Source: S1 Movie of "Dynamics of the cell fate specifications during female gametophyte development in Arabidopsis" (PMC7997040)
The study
The authors film living Arabidopsis thaliana ovules in an in vitro culture system and profile gene expression in isolated gametophyte cells, to ask when and how the cells of the female gametophyte acquire their fates.

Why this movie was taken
It is part of the basic description of nuclear behaviour in the female gametophyte, which normally develops deep inside the pistil. One cultured ovule carries GPR1pro::H2B-mNeonGreen, a fluorescent histone that labels nuclei (shown in grey); the GPR1 promoter was chosen because the gene is expressed in the female gametophyte. No mutation or drug treatment is described for this line. Single panel, spinning-disk confocal, one image every 5 min, played at 30 frames per second. The printed clock is hours:minutes from the start of observation, 00:00 to 29:05. Scale bar 20 µm. Yellow text gives the authors' developmental stage (FG1 in the first frame, FG5 in the last). Other labels: SY, synergid cell; EC, egg cell; Pn, polar nucleus; AC, antipodal cells. The ovule's axis is not marked in the frames shown.

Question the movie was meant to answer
How do the number, position and movement of nuclei change as the female gametophyte develops, and when?

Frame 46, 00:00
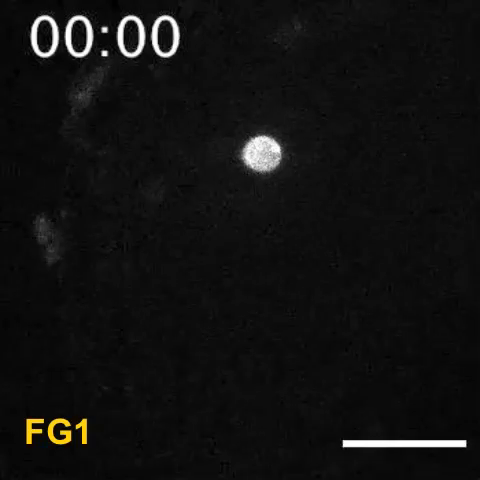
The female gametophyte, or embryo sac, begins as a single haploid functional megaspore, the one meiotic product that normally survives in the Arabidopsis ovule. From other work, its nucleus divides three times without cytokinesis, so two, four and then eight nuclei share one cytoplasm while a growing vacuole and the microtubules help hold them toward opposite poles. Cell walls then partition this coenocyte into two synergids, an egg cell, a central cell with two polar nuclei, and three antipodals. Because position along the micropyle–chalaza axis is thought to guide fate, the movie asks when nuclei divide, where they travel, and how they are placed as cells form.

Here the gametophyte is at FG1, still uninucleate: H2B-mNeonGreen marks one round nucleus about 6 µm across. The histone fills it fairly evenly, without condensed chromosomes or a metaphase plate, so it is in interphase; whether DNA replication is under way cannot be told from this marker. The GPR1 promoter is evidently already active at this stage, or was recently enough for the histone to persist. The surrounding sporophytic tissue is nearly dark, and the faint irregular patches nearby are probably autofluorescence or weak expression rather than further gametophyte nuclei. The cell's outline, vacuole and polarity are unlabelled.

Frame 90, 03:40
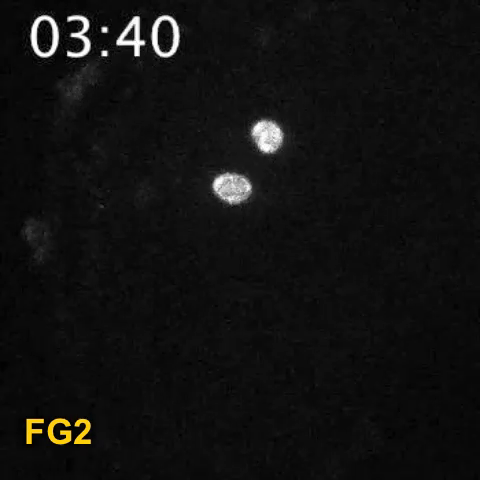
The megaspore has completed its first mitosis and entered FG2 as two sister nuclei, which from other work share one cytoplasm. Preparation was slow: chromatin was still fairly even at 00:35, became patchy by 01:15, then gathered into a few bright H2B foci that sharpened by 02:25. These are probably pericentromeric heterochromatin condensing with the five haploid chromosomes as prophase advances. The foci sit in a nucleus of nearly full size until 03:00, and by 03:05 the chromatin is clumping as late prophase or prometaphase begins; the surroundings darken along with it, probably because the display is scaled to the dense chromatin.

Division itself was far quicker. Chromosomes form a compact, plate-like bar at 03:10, separate as two parallel masses about 4.5 µm apart at 03:15, and reach about 9 µm by 03:20. That burst, at right angles to the bar, fits anaphase on an elongating spindle, which therefore supplies nearly all of the separation. By 03:40 both daughters have decondensed into rounded, interphase-like nuclei about 10 µm apart. Their line of separation may follow the micropyle–chalaza axis, but neither that axis nor the vacuole is marked here.

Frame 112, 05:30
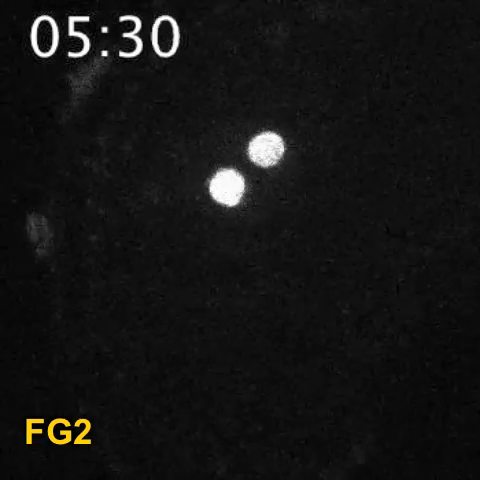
The two sister nuclei are in interphase and have not yet been driven to opposite poles. Instead of continuing apart after mitosis, they drift slightly closer, from about 10 to 8 µm between centres by 04:55, then sit near 9 µm by 05:30 as the line joining them turns. This argues against sustained post-mitotic separation over this interval. It fits early FG2, when, from other work, the large central vacuole that later keeps the nuclei apart has not yet formed. The small shifts may reflect cytoskeletal forces or cytoplasmic flow, although tilting in depth could also shorten the apparent distance.

Both nuclei become rounder, and the smaller one swells to nearly 6 µm across, consistent with continued decondensation and nuclear import. A dark area in one at 04:00 is probably a nucleolus. H2B-mNeonGreen later brightens, especially in the other nucleus by 05:30. New histone synthesis, perhaps with DNA replication, could explain this, but so could a change in focus; the marker alone cannot establish S phase.

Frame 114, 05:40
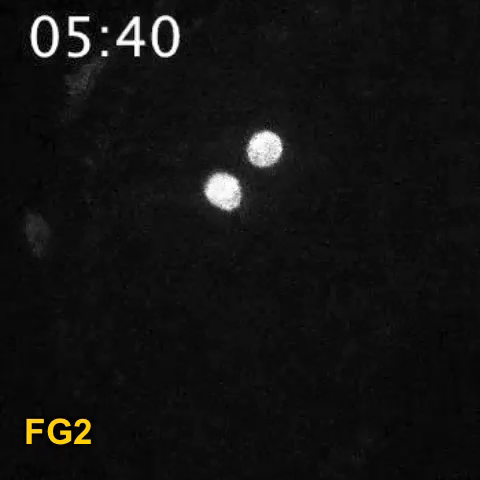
The two nuclei remain in interphase, and one may be starting to move away from its sister. The gap between their centres widens from about 9 to nearly 10 µm, almost all of it after 05:35. Most of this comes from one nucleus, while the other and the surrounding tissue barely shift. The moving nucleus also loses its round outline, bulging on one side and lengthening roughly across the line joining the pair. An intact nucleus deformed like this is probably being pulled or squeezed locally, perhaps by microtubules, actin or a growing vacuole, none of which is labelled. One small step is not yet sustained separation, and rotation in depth could contribute.

Chromatin stays evenly spread, so there is no sign of a second mitosis. H2B signal dips in both nuclei and the background together at 05:35, then recovers, an imaging fluctuation that makes the earlier brightening weak evidence for new histone synthesis.

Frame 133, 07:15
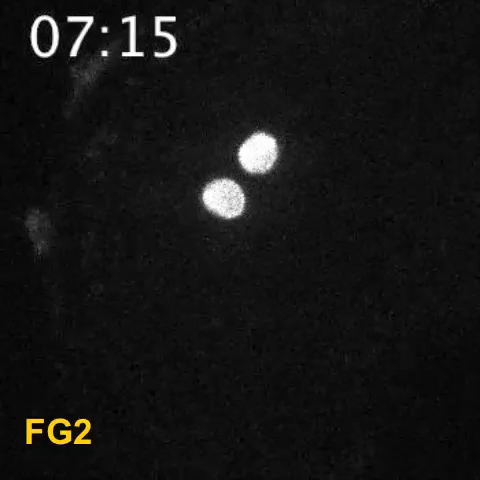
The female gametophyte stays in FG2 interphase, holding its two nuclei as a loosely positioned pair rather than driving them toward opposite poles. Their separation fluctuates between about 8.5 and 10 µm and ends near 9.3 µm, while the line joining them rocks back and forth. The widening at 05:40 was therefore part of this jostling, not the start of sustained separation. Opposing cytoskeletal forces and cytoplasmic flow could produce such reversals, and changes in depth may add to them. If a vacuole is forming, it is not yet pushing the nuclei steadily apart.

Both nuclei repeatedly change outline and recover, suggesting that the local forces are also transient. They seem to enlarge, by roughly 10% in diameter, probably through nuclear import and perhaps DNA replication, although brighter H2B signal and focus can exaggerate size. Their chromatin remains diffuse, without the condensed foci that preceded the first mitosis, so a second division is not yet visibly under way.

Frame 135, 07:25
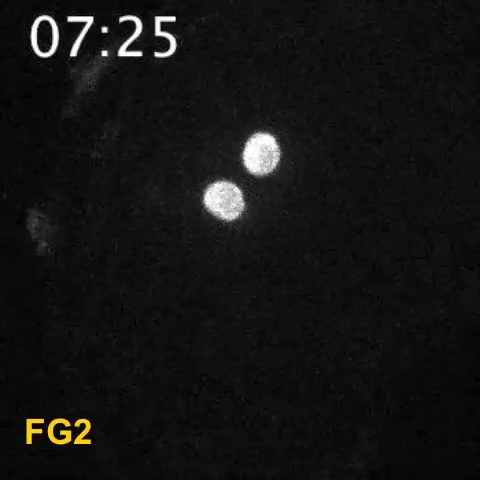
The two-nucleate gametophyte stays in FG2 interphase, and its nuclei are still being jostled without net travel toward the poles. The gap between their centres goes from about 9.3 to 9.6 µm, within the range the pair has already covered, so this is not evidence for separation.

The clearest change is in one nucleus, which lengthens roughly along the line toward its sister by 07:20, then becomes an oval with a differently angled long axis at 07:25. The other keeps its shape better. Reshaping of one nucleus within five minutes favours local forces, probably cytoskeletal, over a push shared by both, though rolling of an already oval nucleus could look similar.

Chromatin remains diffuse, without prophase-like foci. A paler area in the reshaped nucleus at 07:25 may be its nucleolus, visible now that the signal is less saturated. The deep dip in H2B signal at 07:20 affects the background too, so it reflects imaging rather than histone loss.

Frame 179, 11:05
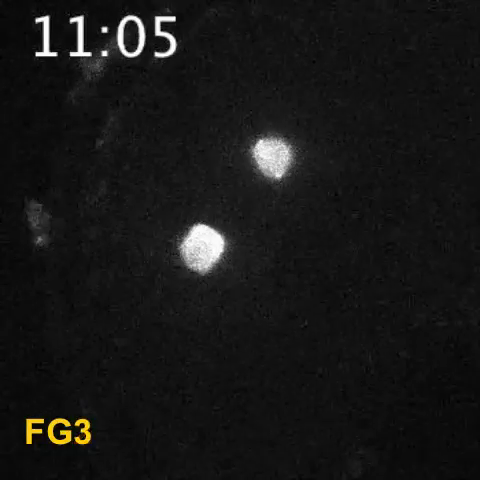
The female gametophyte has passed from FG2 to FG3: its two nuclei, jostling in place for hours, now separate steadily without dividing. Their gap stays near 10 µm until 08:40, reaches about 13 µm by 09:15 and 18 µm by 10:30, then slows to end near 18.5 µm. Starting about five hours after the first mitosis, this cannot be leftover anaphase movement.

FG3 is normally defined by a central vacuole between the nuclei, so small vacuoles probably fused and swelled there, with microtubules perhaps guiding the nuclei. The dark gap fits this but would look the same as unlabelled cytoplasm. One nucleus travels about 8 µm while its sister shifts only about 2 µm, so the push probably meets unequal resistance, or the cell is lengthening mainly at one end.

Both nuclei become angular, as expected under local tension or compression. Brighter chromatin spots come and go, notably at 10:30, without sustained condensation, so the second mitosis has not visibly begun.

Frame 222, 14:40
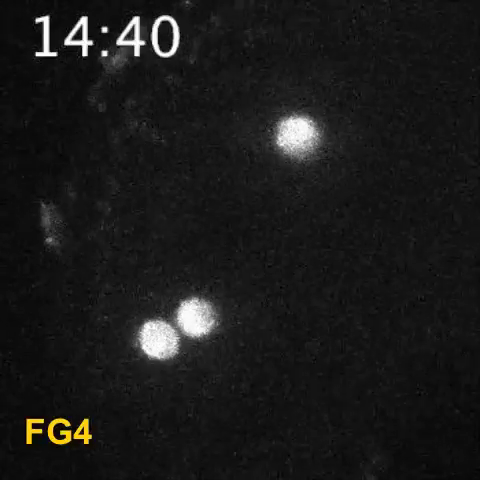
The gametophyte has moved from FG3 to FG4 by dividing both nuclei almost together, making a four-nucleate coenocyte with a pair at each end. The earlier slowing of separation was only temporary: the two nuclei go from about 18.5 to 27 µm apart before dividing, so polar placement came first. Chromatin foci mark prophase at 12:15. By 12:55 one nucleus has a thin metaphase plate, while its partner is a broader clump, either in prometaphase or a tilted plate. Shared cytoplasmic cell-cycle regulators probably keep them in step. By 13:30 four rounded nuclei have re-formed; the sharp plate's daughters lie on either side of it, as its spindle would predict.

Sisters then draw together, one pair from about 9 to 7 µm, while the pairs move to about 37 µm apart. A growing central vacuole probably pushes the pairs outward, and microtubules may gather the sisters. The apparent single nucleus at 14:40 is most likely two sisters overlapping in depth, not fusion.

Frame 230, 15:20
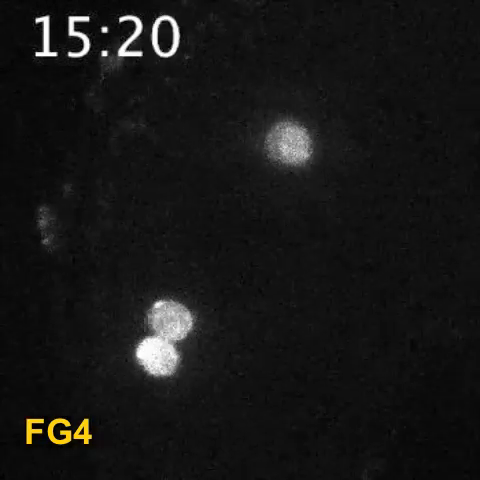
The gametophyte remains a four-nucleate FG4 coenocyte, now rearranging nuclei within one pole while its two ends hold their distance at roughly 37 to 38 µm. The visible sister pair turns by about 40° in 40 minutes and tightens from about 7 to 6 µm between centres, closing the small gap until the nuclei touch or overlap in depth. One sister supplies much of the turn by moving across toward the other's side, so this is a local rearrangement, not drift of the whole ovule. Microtubules or actin probably draw and turn the pair, perhaps within cytoplasm crowded by a large vacuole.

The nuclei swell by roughly 10%, consistent with interphase import. One sister briefly becomes pointed, suggesting local force. Small bright foci, probably chromocentres, appear without sustained condensation, so the third mitosis is not visibly under way.

At the other pole only one round outline shows, and it dims. Its sister could be hidden in line or out of the imaged depth.

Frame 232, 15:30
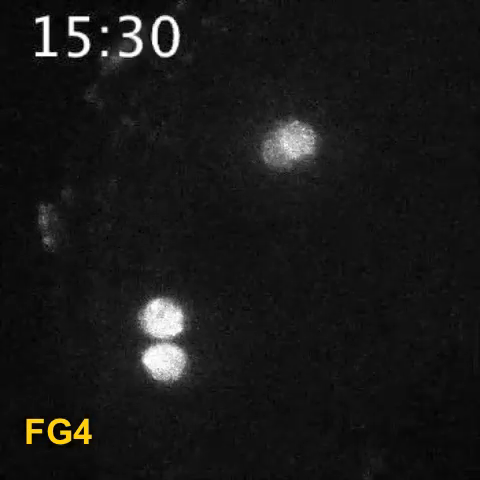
The gametophyte remains a four-nucleate FG4 coenocyte, with nuclei now shifting within both poles while the pairs hold at about 37 to 38 µm apart. At the pole where only one outline showed, two partly overlapping nuclei emerge by 15:30, offset by about 3.5 µm. This strongly supports the earlier reading that one sister was hidden behind the other, and argues against fusion or loss.

At the opposite pole, the sisters turn by roughly 20 to 25°, mostly before 15:25, then part from about 6 to 7 µm, reopening a narrow gap. Their tight contact was therefore transient, and part of the gap could reflect a change in tilt. With the distance between poles steady, local pulling by microtubules or actin, or cytoplasmic flow, is more likely than vacuole expansion; none of these is labelled.

All four nuclei look interphase-like, with no sustained condensation. The sisters' more equal H2B signal could simply mean they now lie at similar depth.

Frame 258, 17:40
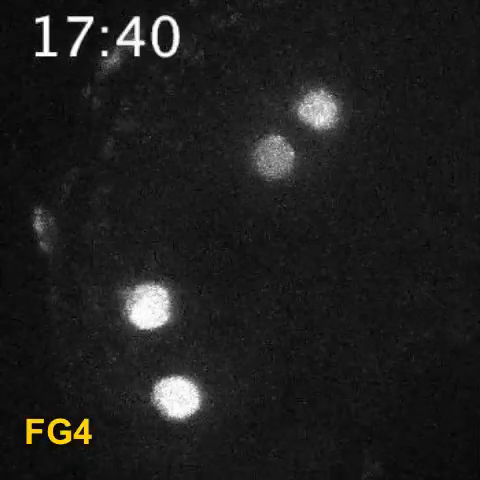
The female gametophyte remains a four-nucleate FG4 coenocyte, but the sisters at both poles are now parting without dividing. This reverses the earlier drawing-together and sets up spacing before the third mitosis. At the pole where the nuclei overlapped, their gap opens from about 3 to 9 µm by 16:40, then creeps to 10 µm. Rotation out of depth could explain much of that. At the other pole the gap widens slowly at first, then faster after 16:35, from about 7 to 15 µm. One sister moves outward while the other shifts inward, so the two are separating rather than drifting together.

The pairs' midpoints move apart by about 4 µm, from 38 to 42 µm, but nearly all of this comes before 16:15, while the wider pair opens fastest after 16:35 with its distance to the other pole steady. Stretching of the whole cell by its central vacuole therefore does not account for that spacing. Microtubules repelling neighbouring nuclei, or cytoplasm and small vacuoles rearranging between sisters, are probable drivers, all unlabelled.

One sister becomes briefly angular, suggesting local force, but no chromatin condenses, so all four nuclei appear to be in interphase.

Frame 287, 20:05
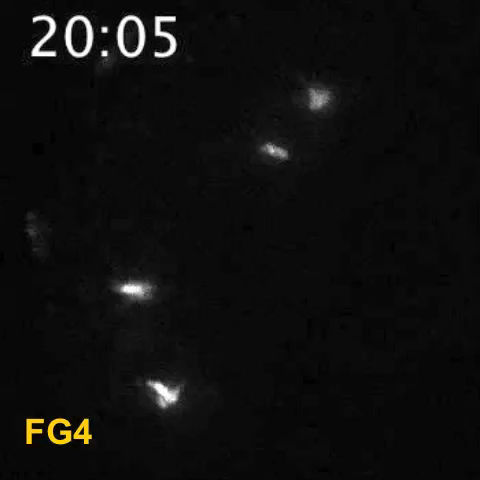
The gametophyte has entered its third, last nuclear division, with all four nuclei reaching prometaphase or metaphase almost together. Chromatin turns grainy around 18:30. By 18:55 it forms bright foci that, unlike the earlier transient spots, persist through 19:40 within nuclei still near full size: a slow prophase. The change to compact chromosomes is abrupt by comparison. All four nuclei are still large at 19:55 and all four are shrunken, dense clumps at 20:00, so envelope breakdown and chromosome gathering probably fall within about five minutes. As before, shared mitotic regulators can explain this synchrony between poles about 41 µm apart.

By 20:05 the inner nucleus of each pair has a thin metaphase plate; the outer ones form irregular clumps, in prometaphase or as tilted plates. Both inner plates lie roughly across the line to their sister, so each should send one daughter toward the cell's middle, a plausible source of polar nuclei.

Spacing came first: the wider pair reaches about 17 µm by 18:05, then barely changes, which probably gives each spindle room and limits interference in the undivided cytoplasm.

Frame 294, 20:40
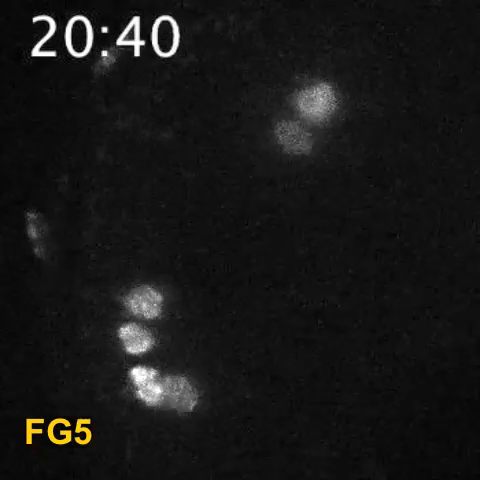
The gametophyte passes from FG4 to FG5 by completing its third mitosis, probably becoming eight-nucleate. Once aligned, it segregates its chromosomes fast: plates persist at 20:10, but daughter masses are apart by 20:15 at both poles and already rounded and decondensing by 20:25. Seven masses are distinguishable in anaphase. The outer mass at the two-outline pole lengthens at 20:15 to 20:20, as expected if it is dividing too, but its daughters are not resolved. Only six outlines remain at 20:40, probably because nuclei overlap in depth there.

At the four-nucleus pole, the inner spindle works along the cell's length, as its plate predicted, and the outer spindle nearly across it. If this is the micropylar end, that fits the usual arrangement: synergid nuclei from the outer division, egg and polar nuclei from the inner one.

The innermost daughters do not yet head for the cell's middle. At the four-nucleus pole both daughters of the inner spindle retreat together by about 5 µm, keeping some 6 µm between them and closing on the outer pair. At the other pole the innermost nucleus retreats about 2 µm. Moving as a pair suggests they are pushed by the central vacuole or drawn by shared microtubules, neither labelled.

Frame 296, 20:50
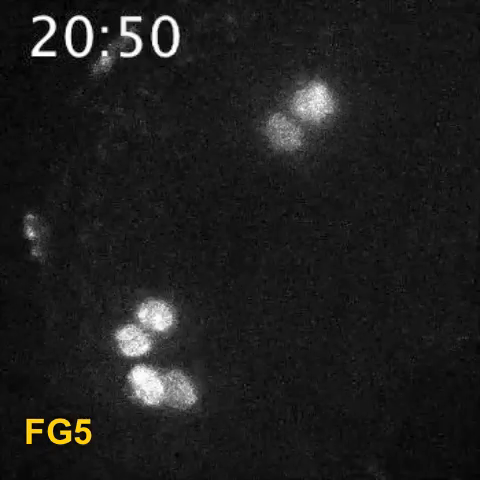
The gametophyte is in early FG5 interphase and still rearranging its new nuclei, but the innermost ones now shift mainly sideways, with little further retreat toward the poles. At the four-nucleus pole the innermost nucleus moves steadily by about 3 µm past its neighbour, which hardly moves; their line turns by about 30° while their spacing stays between 5 and 6 µm. At the other pole the inner nucleus moves about 1.5 µm the opposite way across the cell. Movement of single nuclei in opposite directions rules out whole-ovule drift.

In a membrane-marked ovule from the same study, the egg's sister nucleus makes a similar sideways swing 25 to 80 minutes after this division, while new membrane encloses the egg nucleus and extends across the cell beside it. The shift here, at 25 to 35 minutes, may therefore accompany cell formation, with microtubules probably involved, but membranes are unlabelled. It is not yet polar-nucleus migration toward the middle.

The two-lobed nucleus of the outer pair smooths into an oval, consistent with continued decondensation after mitosis, though tilt could contribute. The brief H2B dip at 20:45 affects everything, so it is imaging. Six outlines remain, leaving the eight-nucleus count unconfirmed.

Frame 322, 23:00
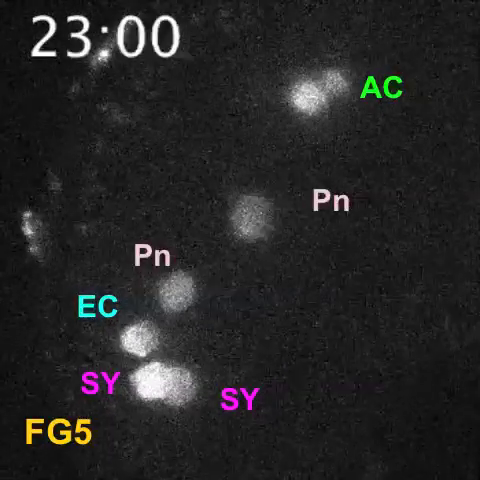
The two polar nuclei, one from each pole, begin to converge on the middle. At the four-nucleus pole, the innermost nucleus first swings sideways and slightly back, reaching about 10.5 µm from its near-stationary sister by 21:35. It holds there until about 22:05, then returns about 8.5 µm across the cell by 22:30 and pauses. Its counterpart moves little until 22:15, then travels about 12 µm, halting near 22:55, just as the first nucleus sets off again. The polar nuclei close from about 37 to 17 µm while egg, synergid and antipodal nuclei largely hold position. Such selective movement suggests active cytoskeletal transport around the vacuole, all unlabelled.

In a membrane-marked ovule from this study, membranes extend around the egg and antipodal cells within about 80 minutes of the third mitosis, before the polar nuclei converge. Here the convergence starts two hours after it, so it probably happens inside an already formed central cell.

The authors' labels confirm the predicted layout: egg and polar nuclei are sisters from the inner spindle, and the synergid nuclei come from the outer one. The outer antipodal nucleus resolves into two by 21:35, giving seven outlines; a third antipodal nucleus is probably hidden. After 22:25 the egg's sister dims by about 40% to match its partner, perhaps through depth or histone dilution.

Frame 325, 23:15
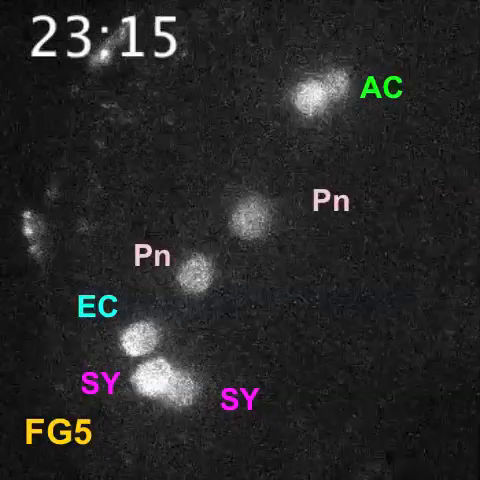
The polar nuclei keep converging, probably within the central cell, but the work has changed hands: the one from the antipodal pole, which had just travelled about 12 µm, now stays put, while the egg's sister moves about 4 µm. It heads almost straight at its partner, in steps of about 1 to 2 µm per 5 minutes, closing their centres from about 17 to 13 µm. Its distance from the stationary egg nucleus grows from about 10 to 14 µm, so these mitotic sisters are now parting toward different positions.

Alternating movement suggests that each nucleus is driven or held separately, probably by actin or microtubules; a mutual pull remains possible if the halted nucleus is anchored. Both stay round and distinct, with about 6 µm between their edges, so neither contact nor fusion has begun.

The synergid nuclei only shift slightly against each other, and the antipodal nuclei hold their places. The moving polar nucleus changes little in brightness, so its earlier dimming has not reversed.

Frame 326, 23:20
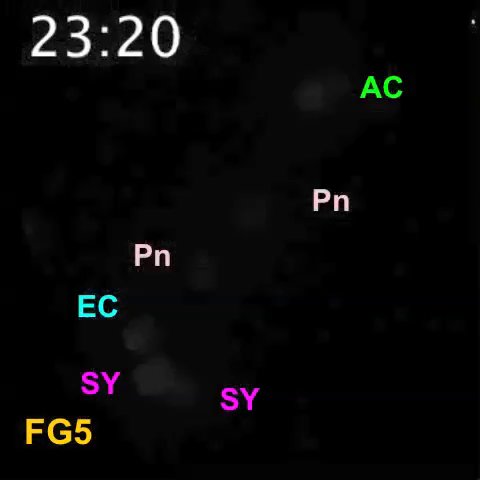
The polar nuclei are still converging and have not met. The egg's sister moves only about 1 µm in these five minutes, partly sideways instead of straight at its partner. The partner stays nearly still, so the distance between their centres barely changes, from about 13 to 12.5 µm, within measuring error in so faint an image. This may be a slowing or a small change of course after the direct approach. If real, it would fit a nucleus steered by cytoskeletal tracks or a cytoplasmic strand, neither of which is labelled.

The egg, synergid and antipodal nuclei essentially hold their places, so the step is not ovule drift. The H2B signal collapses in every nucleus and in the background at once, which points to imaging, not histone loss or a shutdown of the promoter; it also leaves chromatin texture and nuclear size unreadable here.

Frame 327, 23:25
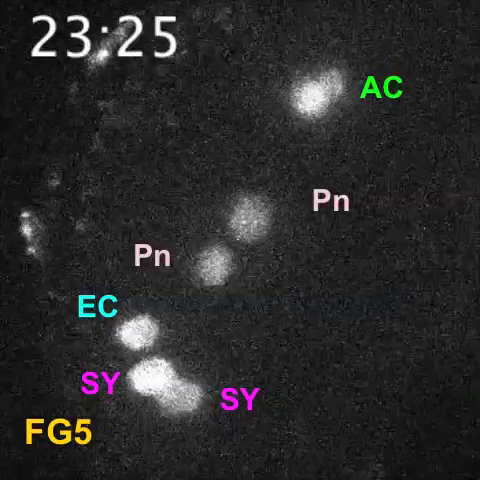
The central cell is close to bringing its two polar nuclei together. The egg's sister nucleus resumes a direct approach, moving about 2 µm toward its almost stationary partner. Their centres close from about 12.5 to 9.5 µm, leaving roughly 3 µm between their edges, while its distance from the egg nucleus grows to about 16.5 µm. The slowing suggested at 23:20 was therefore at most a brief pause, and may have been measuring error in that faint image. Continued one-sided travel fits transport by actin or microtubules toward a held partner, both unlabelled.

The polar nuclei remain round and separate, so neither contact nor fusion has begun. The egg, synergid and antipodal nuclei barely move. H2B signal returns in all of them together, confirming that the dip was imaging. Both polar nuclei remain dimmer than the egg nucleus, but one synergid nucleus is also dimmer than its sister, so depth alone could explain this without a difference in cell fate.

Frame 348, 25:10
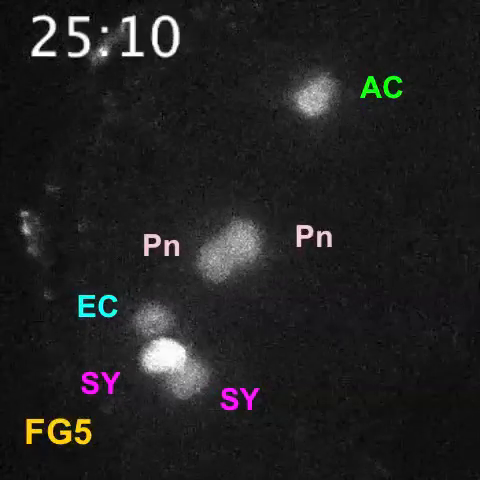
The central cell's polar nuclei have met and now stay together. The egg's sister makes most of the last approach by 23:30, then its partner moves about 4 µm in the same direction as the egg pole, mostly between 23:30 and 24:00, so that partner was only temporarily held. Their outlines touch by about 23:40, and their centres settle between 6.5 and 5 µm apart. Staying together for over an hour suggests real apposition, although overlap in depth could exaggerate it. A waist still separates two lobes at 25:10, so fusion is not shown; from other work, it requires joining both nuclear envelopes [PMC7586128].

The egg and synergid nuclei shift roughly 3.5 to 4 µm toward the middle while the antipodal group barely moves, which may reflect local growth, vacuole changes or a tilt. One synergid nucleus briefly approaches the egg nucleus and leaves a gap to its sister at 24:55, so these nuclei retain some mobility.

H2B in the egg nucleus begins to fall around 23:30 and loses over a third of its brightness by 25:10, while the brighter synergid nucleus stays near saturation. The antipodal signal drops too, and one antipodal outline is lost, so depth could explain much of this, as could differing histone supply; it does not establish fate.

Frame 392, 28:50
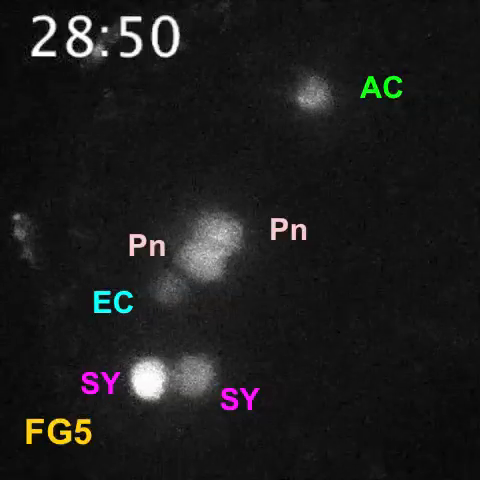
The egg apparatus is sorting itself out: the egg nucleus and the synergid nuclei move apart. The egg nucleus travels about 5 µm toward the polar nuclei, while the brighter synergid nucleus backs about 4.5 µm toward its own pole, reversing its earlier shift inward. The gap between them widens steadily, from about 6 to 15 µm. The synergids lie side by side across the cell around 27:00, then separate to about 7 µm. In a membrane-marked ovule from the same study, the egg cell elongates toward the central cell from about four to seven hours after the third mitosis, carrying its nucleus at the leading end, while the visible synergid nucleus stays near the micropyle. The movement here, five to eight and a half hours after that division, fits the same polarised growth; walls and vacuoles are unlabelled.

The polar nuclei stay paired about 5 to 5.5 µm apart, rocking by 20 to 30° and shifting 2 to 3 µm, mostly sideways. Their waist softens around 26:25 but returns, so fusion is still not shown. H2B keeps fading in the egg nucleus, to roughly half its 25:10 level, and falls in the antipodal outline too, while the polar pair stays clear; depth, dilution or falling promoter activity could each explain this.

